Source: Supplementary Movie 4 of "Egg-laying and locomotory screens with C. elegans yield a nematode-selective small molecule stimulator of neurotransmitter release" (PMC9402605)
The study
The authors screen a library of worm-active small molecules ("wact" compounds) on the free-living nematode Caenorhabditis elegans, using egg-laying and locomotion as read-outs, to look for candidate nematicides, and compare selected compounds across other nematode species.

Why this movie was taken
It is one of a set of example movies for the locomotion survey. Worms are on agar medium with the compound mixed in. There are no fluorescent markers; this is transmitted light, grey in the first clip and yellow-orange in the last. Three clips are joined, not one continuous recording: wild-type C. elegans (N2) on 60 µM wact-55 after 80 min; from about 18 s, N2 on 60 µM wact-203 after 80 min; from about 21 s, wild-type Rhabditophanes diutinus on wact-55 after 2 h 50 min (the frame label says 15 µM, the supplement says 60 µM). The times are length of exposure. Digits in the on-screen note of the first clip are a countdown, not an experimental clock. Scale bar 100 µm (printed as "µM"). Frame interval is not stated; many frames are duplicates.

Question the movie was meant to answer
What do the body posture and movement of each worm look like on each compound, and how do the clips compare?

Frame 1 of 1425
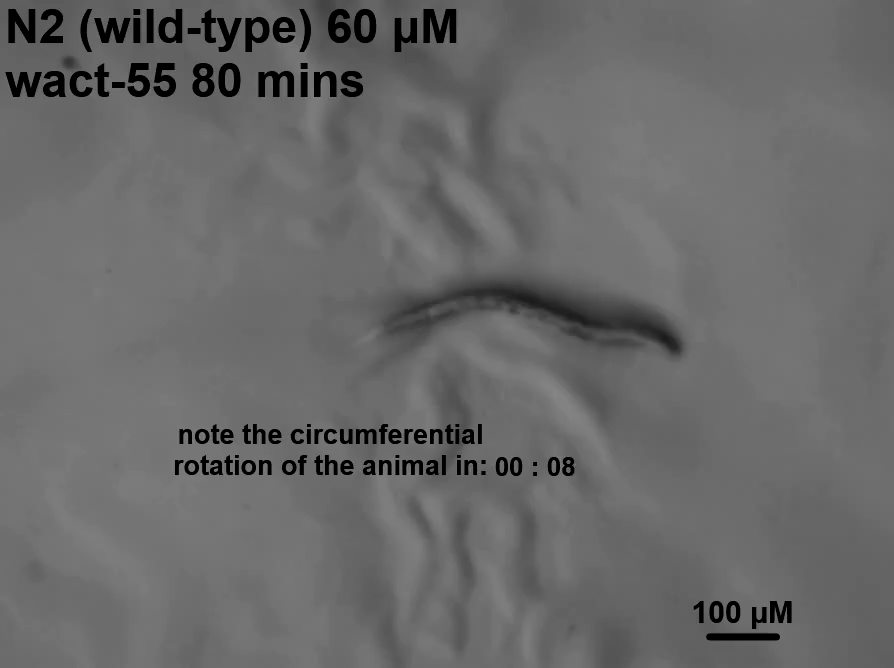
The system is the crawling machinery of *C. elegans*. Four longitudinal quadrants of body-wall muscle run beneath an elastic cuticle, which is held taut by internal pressure. Cholinergic motor neurons excite muscle on one side while GABAergic neurons relax the opposite side, so dorsal and ventral bends alternate and travel along the body. The worm normally lies on its left or right flank, and these bends push against the agar in the plane of the surface. Turning around the long axis would require uneven force among the quadrants or a twisted cuticle. The experiment asks how wact compounds alter this posture and movement, first in N2 after 80 min on wact-55.

This worm holds one shallow arch that flattens toward its blunt end, probably the head, while the opposite end tapers to a thin, pale tip, probably the tail. It lacks the deep S-shaped wave typical of a crawling worm, but is neither tightly coiled nor obviously shortened. By the scale bar it is roughly 450 µm long, which would suit a larva better than a full-grown adult. The shallow bends could reflect weak or poorly alternating muscle drive, or merely a pause. One frame cannot separate these, and the rotation announced by the caption is not yet visible.

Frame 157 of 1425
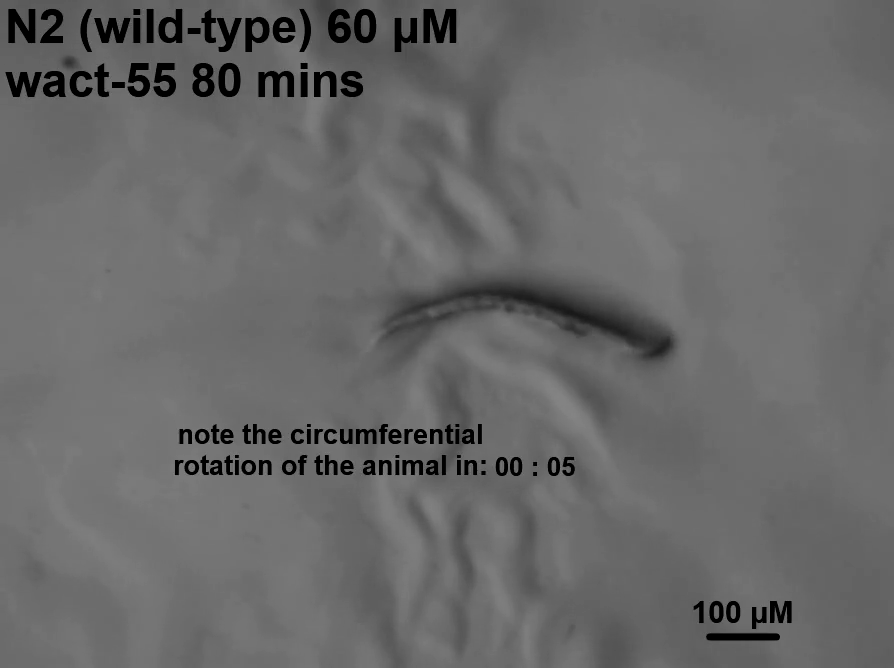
Both ends of the worm keep bending while the midbody holds its arch, so its muscles are not fully paralysed, but bending is not becoming a travelling wave. The presumed head swings from its flattened position down in line with the arch, and as it does so the thin tail tip curls toward the same side, then eases back out while the head stays down with little change. The head finally pulls back and ends in a short hook at the tip. The midbody barely shifts, and the worm gains no ground.

In *C. elegans*, nerve-ring motor neurons drive head muscle, while ventral-cord motor neurons drive the body. wact-55 may therefore leave drive at the two ends working while weakening midbody output, muscle relaxation or the coupling that passes each bend backward. A paused worm can also swing its head, so this remains a guess.

The final hook looks foreshortened, perhaps from bending out of the agar plane. The midbody granules keep their position along the same edge, so the trunk has not clearly rolled yet.

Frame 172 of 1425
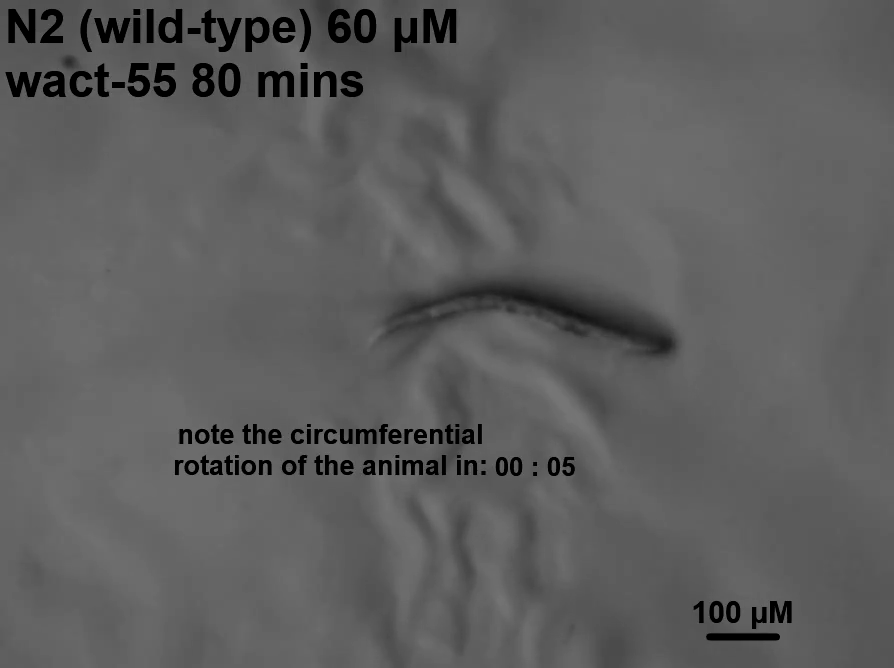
The head muscles release their bend while the trunk stays still. The short hook at the presumed head tip holds at first, then opens within a few frames, so the tip lies almost in line with the front of the body again and stays there. The muscle at the tip can therefore still relax, or be pulled back by its antagonists, rather than being locked in contraction. Internal pressure and the elastic cuticle would help it spring straight once the drive drops.

Nothing follows behind it: the midbody arch and pale tail keep their shape and place, and no bend passes backward. This fits the earlier guess that head drive outlasts body drive on wact-55, but a trunk that is silent and one held in steady, balanced tone would look the same here. The granules remain along the same edge of the midbody, so the trunk still shows no roll, and the straightened tip could equally reflect a small head turn out of the agar plane.

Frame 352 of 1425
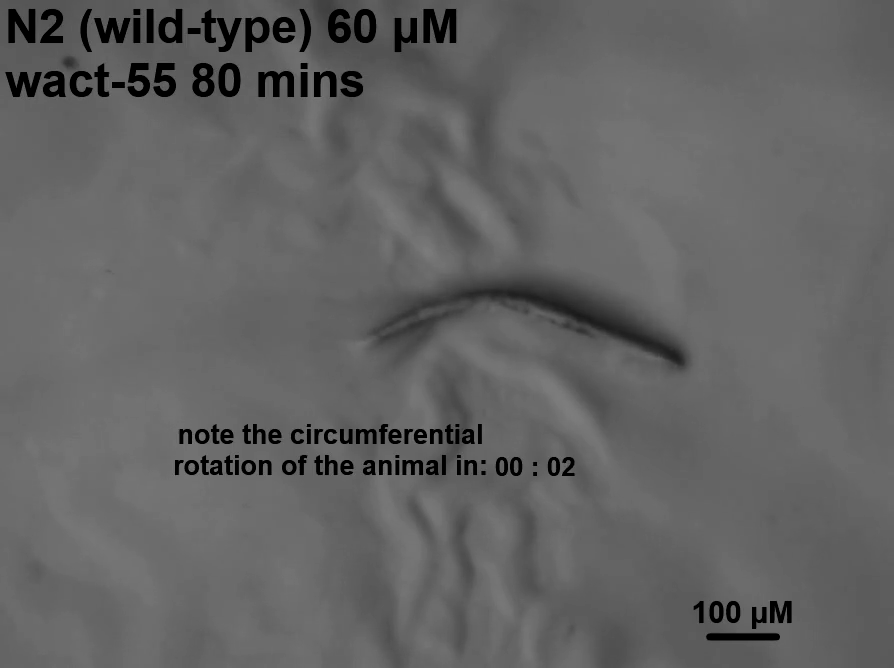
The head muscles now drive bends in both directions, and the trunk turns on its long axis as they do so. The presumed head first lifts into a counter-bend, giving the front third of the worm a shallow S. It then lies flatter with its tip turning down, curls sharply to the opposite side, and finally straightens in line with the arch. Alternating contraction and relaxation of opposing head muscles would produce this, so neither side is locked or silent.

As the counter-bend forms, the midbody granules spread across the body's width. They then settle into a thin line along one edge, with a pale stretch beside it, and keep that view. The closing pattern does not match the opening one although the arch is almost the same, so the trunk has probably rolled part of the way round and stayed there. A focus change is a weaker explanation because the new view persists. Uneven pull among the head's four muscle quadrants could supply the torque.

The midbody arch keeps its shape, and the tail tip only unbends and slides back by about 20 µm, so the worm gains no ground. Weak body drive or poor backward coupling on wact-55 would explain this, though a foraging pause remains possible. A full rotation has not been shown.

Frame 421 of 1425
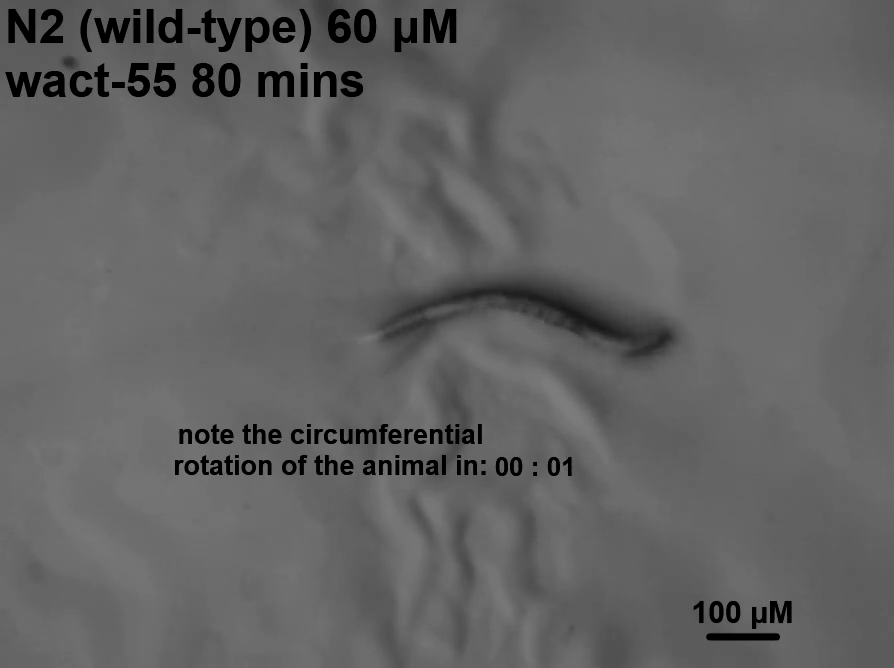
The head muscles go through another cycle, and the trunk again turns about its long axis. The presumed head tip first curls gently with the arch and holds there, then straightens. It next swings quickly into an opposite bend, leaving the front third in a shallow S.

The midbody granules still lie in a thin line along one edge when this swing begins. Only afterwards, within a few frames and while the head bend is held, do they spread across the body's width, as the tail tip is drawn slightly toward the head. The same broad view appeared during the earlier counter-bend, so a focus change alone now seems less likely than a roll. The trunk is probably passing back through a position it crossed before. Uneven pull among the four muscle quadrants of the head could rotate the front and pass torque backward through the stiff cuticle, rolling a trunk that offers little resistance.

The arch persists, no bend travels along it, and the worm makes no headway. This is at most a partial roll, and whether it continues or springs back remains open.

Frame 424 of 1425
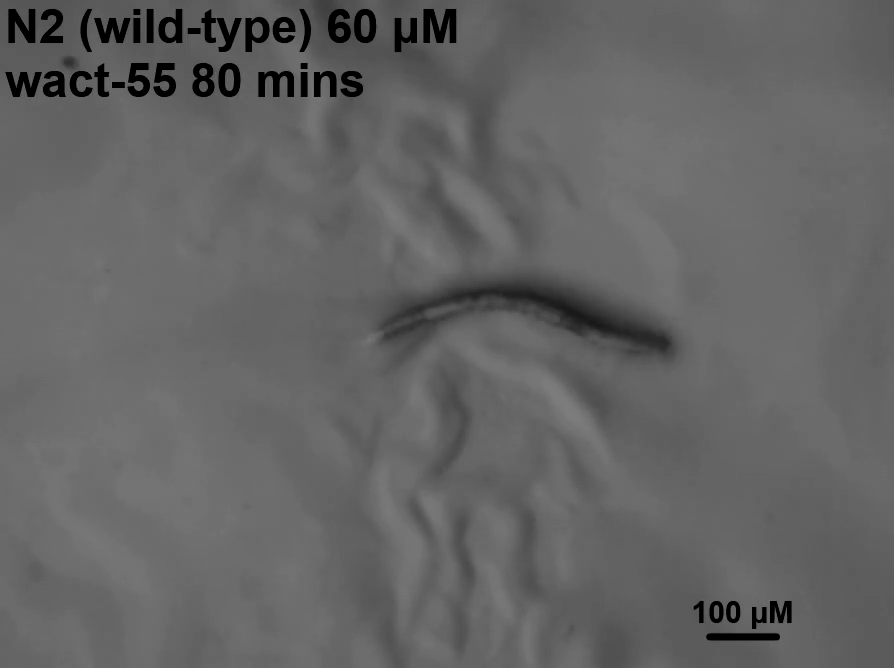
The head muscles drop their counter-bend within three frames, and the presumed head tip swings back almost in line with the front of the body. Relaxation of the contracted side would allow this, probably helped by cuticle recoil or a pull from the opposing muscle, as in the earlier releases. The front third loses its shallow S, while the midbody arch and pale tail tip stay nearly where they were.

The trunk's internal pattern does not simply stay as it was at the end of the counter-bend. The granular midbody looks less uniformly speckled, and a pale stretch between midbody and tail has clearer borders. A small further turn about the long axis could bring different tissue, such as gut or gonad, into view without changing the body's outline, but a slight focus shift could look the same. The direction of any turn cannot be read here, and a full rotation is still not shown.

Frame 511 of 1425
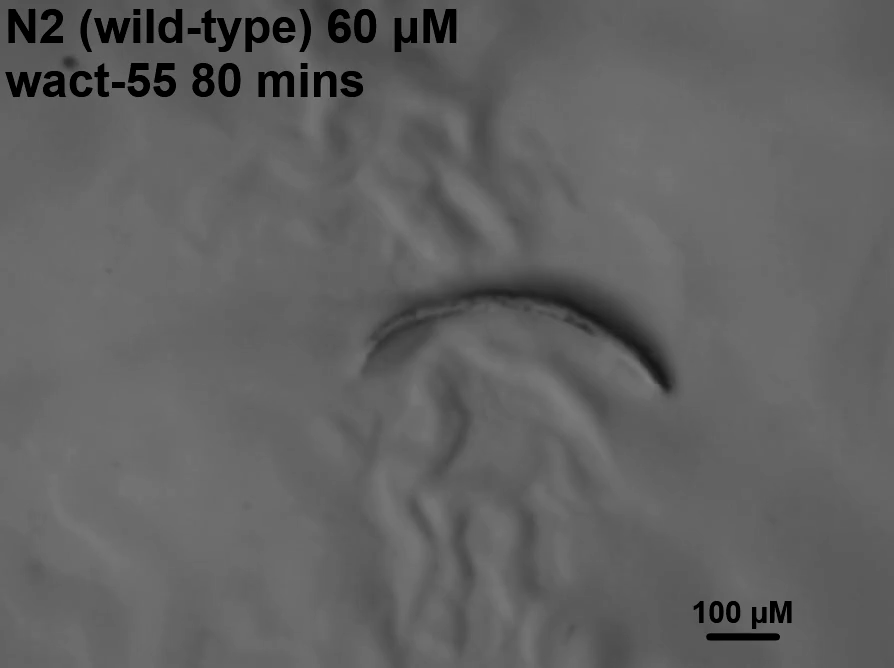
The trunk rocks about its long axis while the worm's muscles pull both ends toward the arch side. The presumed head snaps from nearly straight into a steep bend within about six frames, roughly a tenth of a second of playback, and the midbody granules return at once to the dotted pattern seen at the start of the clip. After a short hold, that pattern gives way within about nine frames to the thin edge line seen before the last counter-bend, and then stays. Views that recur and retrace their order fit rolling back and forth better than one continuous turn, although a complete rotation, as the caption announces, cannot be excluded. Each change is abrupt and followed by a hold, so torque probably comes in jerks of uneven quadrant contraction.

After the second roll, the tail end turns down the same way as the head, and both settle slowly into one deeper C. The midbody curvature hardly changes between them and the worm gains no ground, so this is not a clear travelling wave. Excitation along one side without timely alternation could produce it. A roll that brings an out-of-plane tail bend into view could too.

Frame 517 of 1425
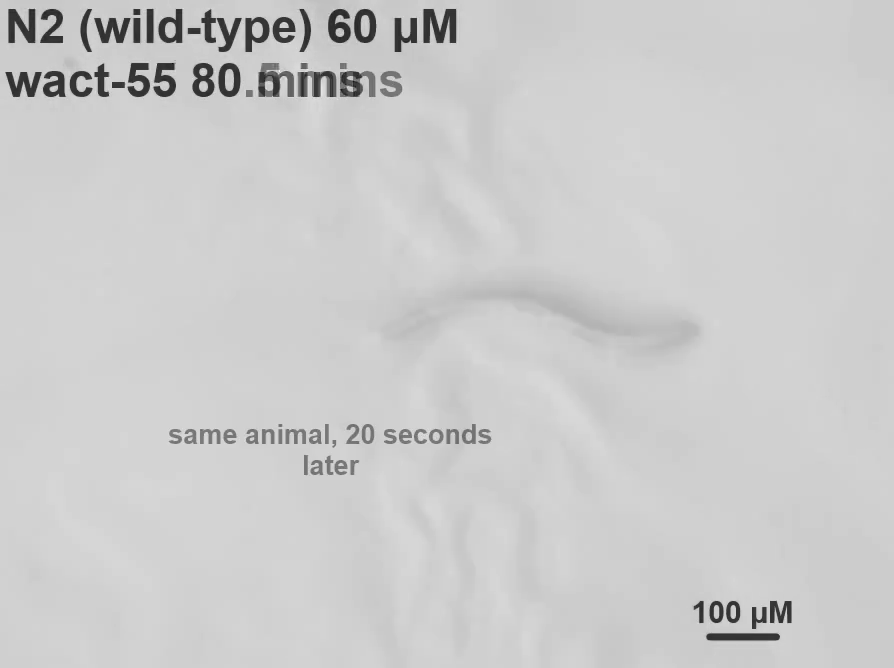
The worm has come through a 20-second gap without leaving its place, so its failure to advance on wact-55 is more than a momentary halt. The movie cuts here to the same animal at 80.5 min: the midbody arch still sits against the same ridges in the agar, but the single deep C has become a shallow S. The presumed head has swung to the opposite side, and the tail has left its strong curl. How the worm got there was not shown, and this blended frame gives no speed or order of events.

The one-sided contraction was therefore reversible at both ends, which argues against a locked contracture. Motor neurons evidently still switch the head muscles between sides, while the midbody keeps the same bend. That supports the guess of weak trunk alternation or poor backward coupling, and makes a brief foraging pause less likely. A longer pause remains possible, but N2 on solvent alone for the same 80 min crawl with full S-shaped waves in a companion movie.

The granules are too faint in the blend to show whether the trunk rolled during the gap.

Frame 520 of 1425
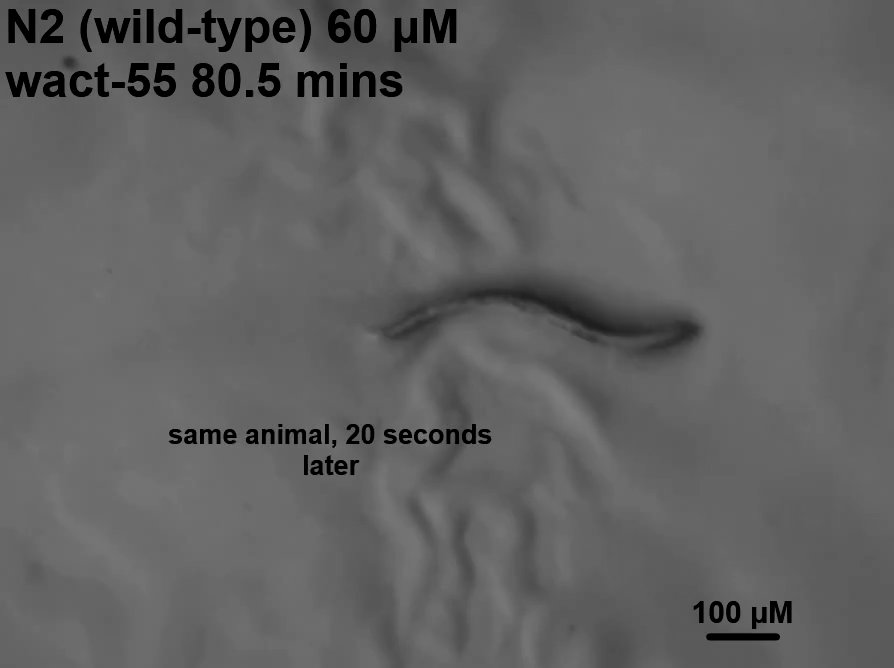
The worm simply holds its shallow S over these three frames. The head muscles keep their counter-bend, the thin tail tip is turned slightly to the same side as the head, and the midbody does not visibly move; the stronger contrast comes from the cut finishing, not from the animal. The two ends therefore share a side again, now opposite to the deep C before the gap.

The clearer view also bears on the roll. The midbody granules form a thin line along the inner edge of the arch, the same edge as before the 20-second gap. The trunk has therefore either stayed on, or returned to, roughly the same flank, or made a whole turn during the gap; matching views cannot tell these apart.

The narrow line also shows that a head counter-bend does not by itself fix the trunk's orientation, because earlier counter-bends came with the broad granule pattern. Those turns followed quick swings, so they probably needed the active movement, or a less balanced pull among the four muscle quadrants.

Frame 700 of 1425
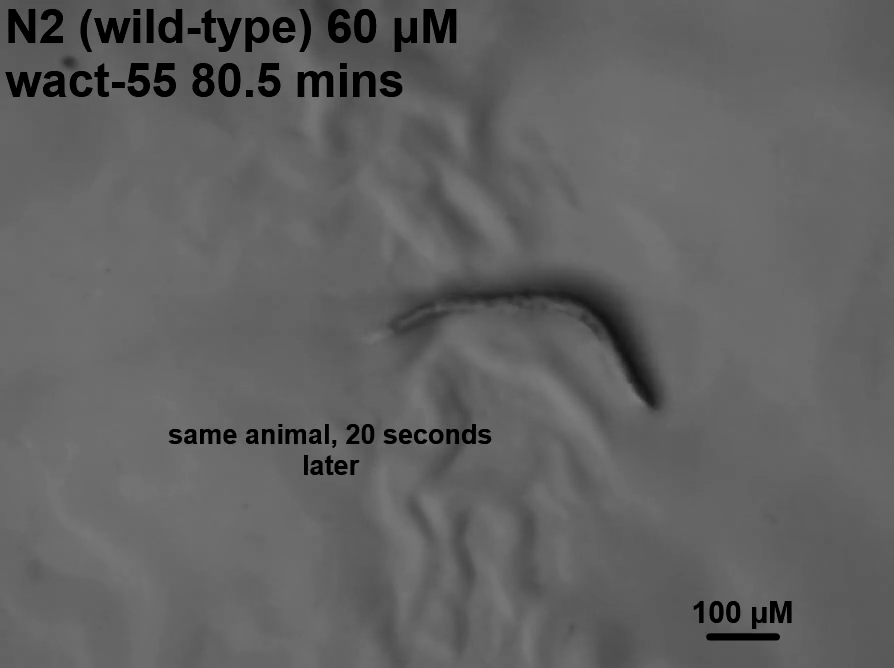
The worm's motor system now passes a bend partway backward, then stalls. The head muscles first release the counter-bend, so the front lies nearly straight. They then contract on the arch side, hooking the tip, and the bend deepens and shifts back to about a third of the body length while the head tip ahead of it straightens. After that the posture is held, with only a slight opening of the front.

In *C. elegans*, motor neurons that sense bending ahead of them help excite the next stretch of muscle (reviewed in PMC6173582). That coupling therefore probably still works in the front of this worm but fails to carry the bend through the trunk. The earlier view that the midbody keeps a fixed arch needs correcting, because it flattens as the front bend forms. The tail tip swings over to the arch side with the head, but makes no strong bend, and the worm gains no ground.

The trunk also rolls briefly. While the front is almost straight, the midbody granules spread across the body's width, and they narrow again to the inner edge as the hook begins. The roll therefore precedes the strong swing, and the large bend that follows brings no clear further turn.

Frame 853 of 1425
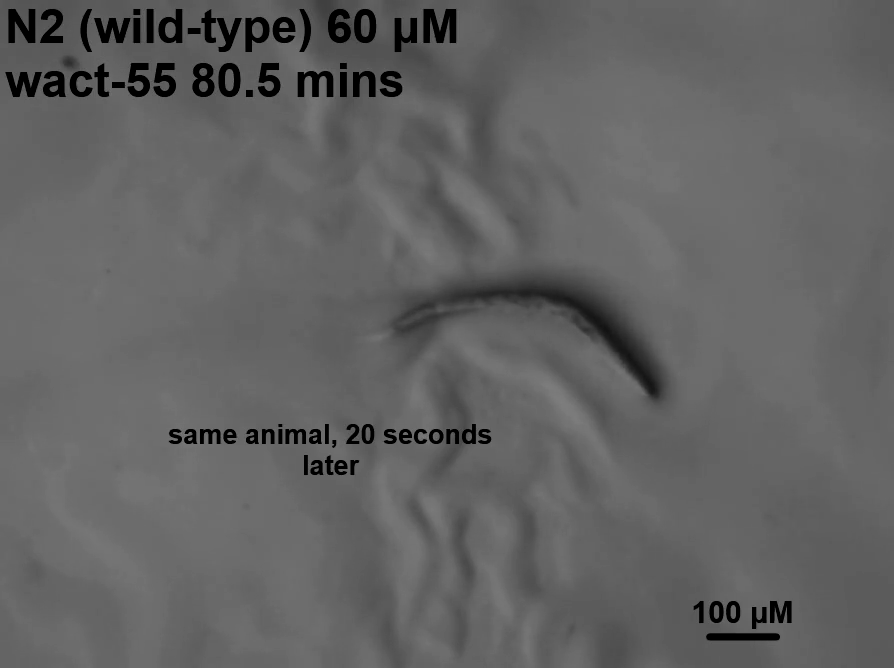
The head muscles start a new counter-bend, but the trunk does not take it up and the bend dies out. After a nearly still start, the presumed head tip hooks sharply away from the arch. The hook then opens into a broader counter-bend slightly farther back, giving the front half a brief S. The front next straightens and stays almost straight, and the older bend behind it softens into a smooth, shallow arch.

This second stalled bend supports the guess that coupling works for a short distance behind the head but fails to recruit the trunk, although a head swing without forward-crawling drive could look similar. The worm ends close to its opening posture, which may be where it rests when head drive falls and cuticle recoil and muscle tone balance. The tail stays in place, so there is no net crawling.

The granules keep to the inner edge through this active counter-bend, so such a swing alone is not enough to roll the trunk.

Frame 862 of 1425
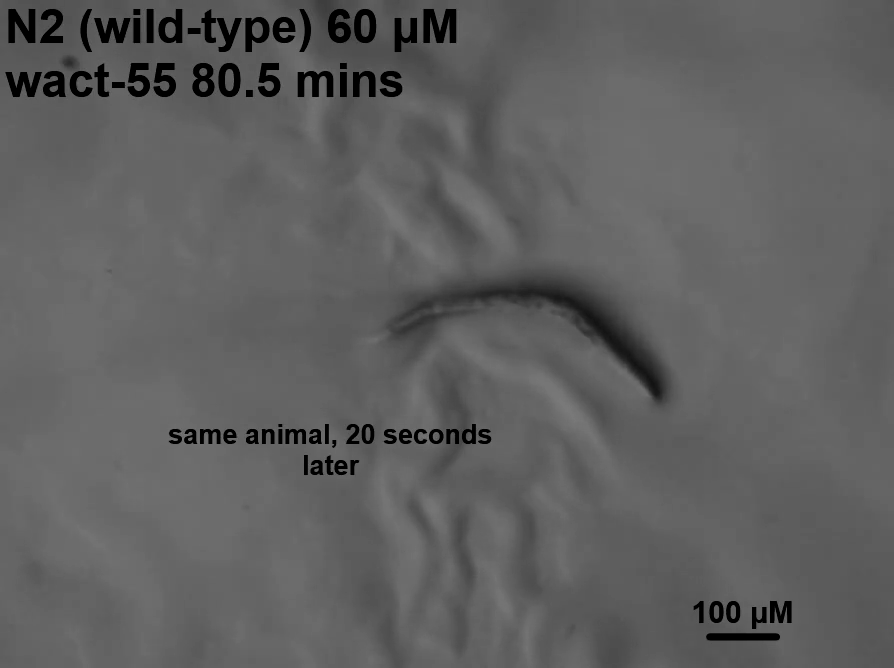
The worm's muscles essentially hold the resting posture reached after the last counter-bend: the midbody keeps its shallow arch, the front stays almost straight and the pale tail tip does not leave its place. At most, the presumed head tip edges outward and looks slightly blunter by the end. That could be the start of another head contraction or a small tilt out of the agar plane, but it is too slight to count as a new bend.

The hold fits the idea that this shape is where cuticle recoil and muscle tone balance between bouts of head drive. A few frames of stillness cannot separate low motor-neuron output from steady, balanced contraction. The granules just behind the front bend look a little more distinct while staying along the inner edge, so any turn about the long axis is too small to tell from a focus change.

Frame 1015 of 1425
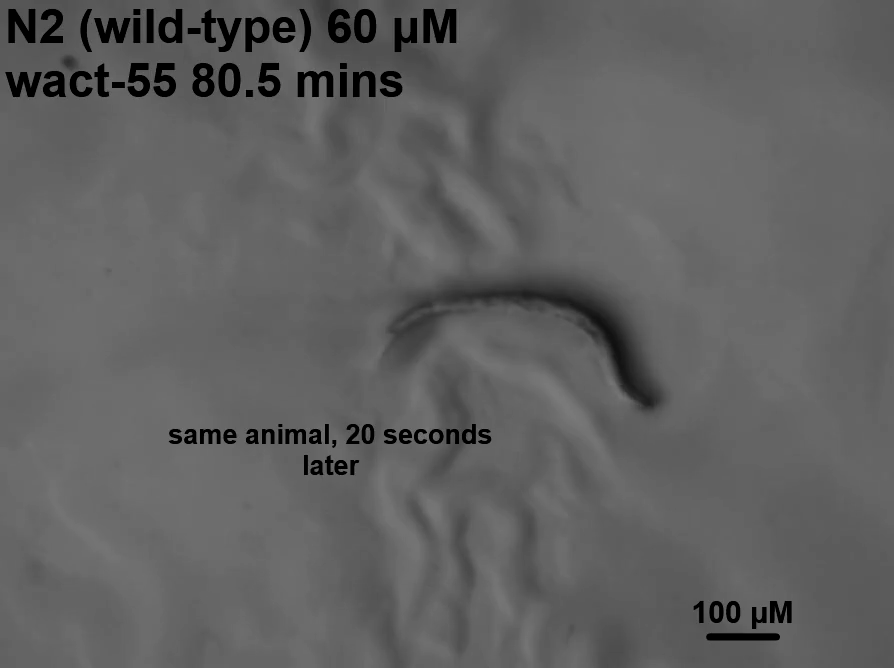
The motor system drives the presumed head through a full cycle while the tail bends too, but the midbody between them does not bend in sequence. The head muscles hook the tip to the arch side, then the hook opens. The bend soon deepens about a third of the way back, almost to a right angle, as the tail end turns down the same way and the midbody flattens. The head tip then swings outward into a counter-bend, leaving the front in an S, while the tail stays turned down.

This repeats the paired end-bending seen before the gap, so the tail still contracts on wact-55. Because the midbody flattens, the tail is probably not receiving a wave relayed from the head; local tail drive or shared one-sided excitation could explain it. An out-of-plane tail or passive pull also remains possible.

The worm again makes no net headway, but its trunk rocks once. As the hook opens, a bright, clear stretch replaces the granules along part of the midbody for about ten frames, then the granular view returns just before the tail curls. A brief roll out and back would expose different tissue in this way, so torque on the trunk again comes in a short bout.

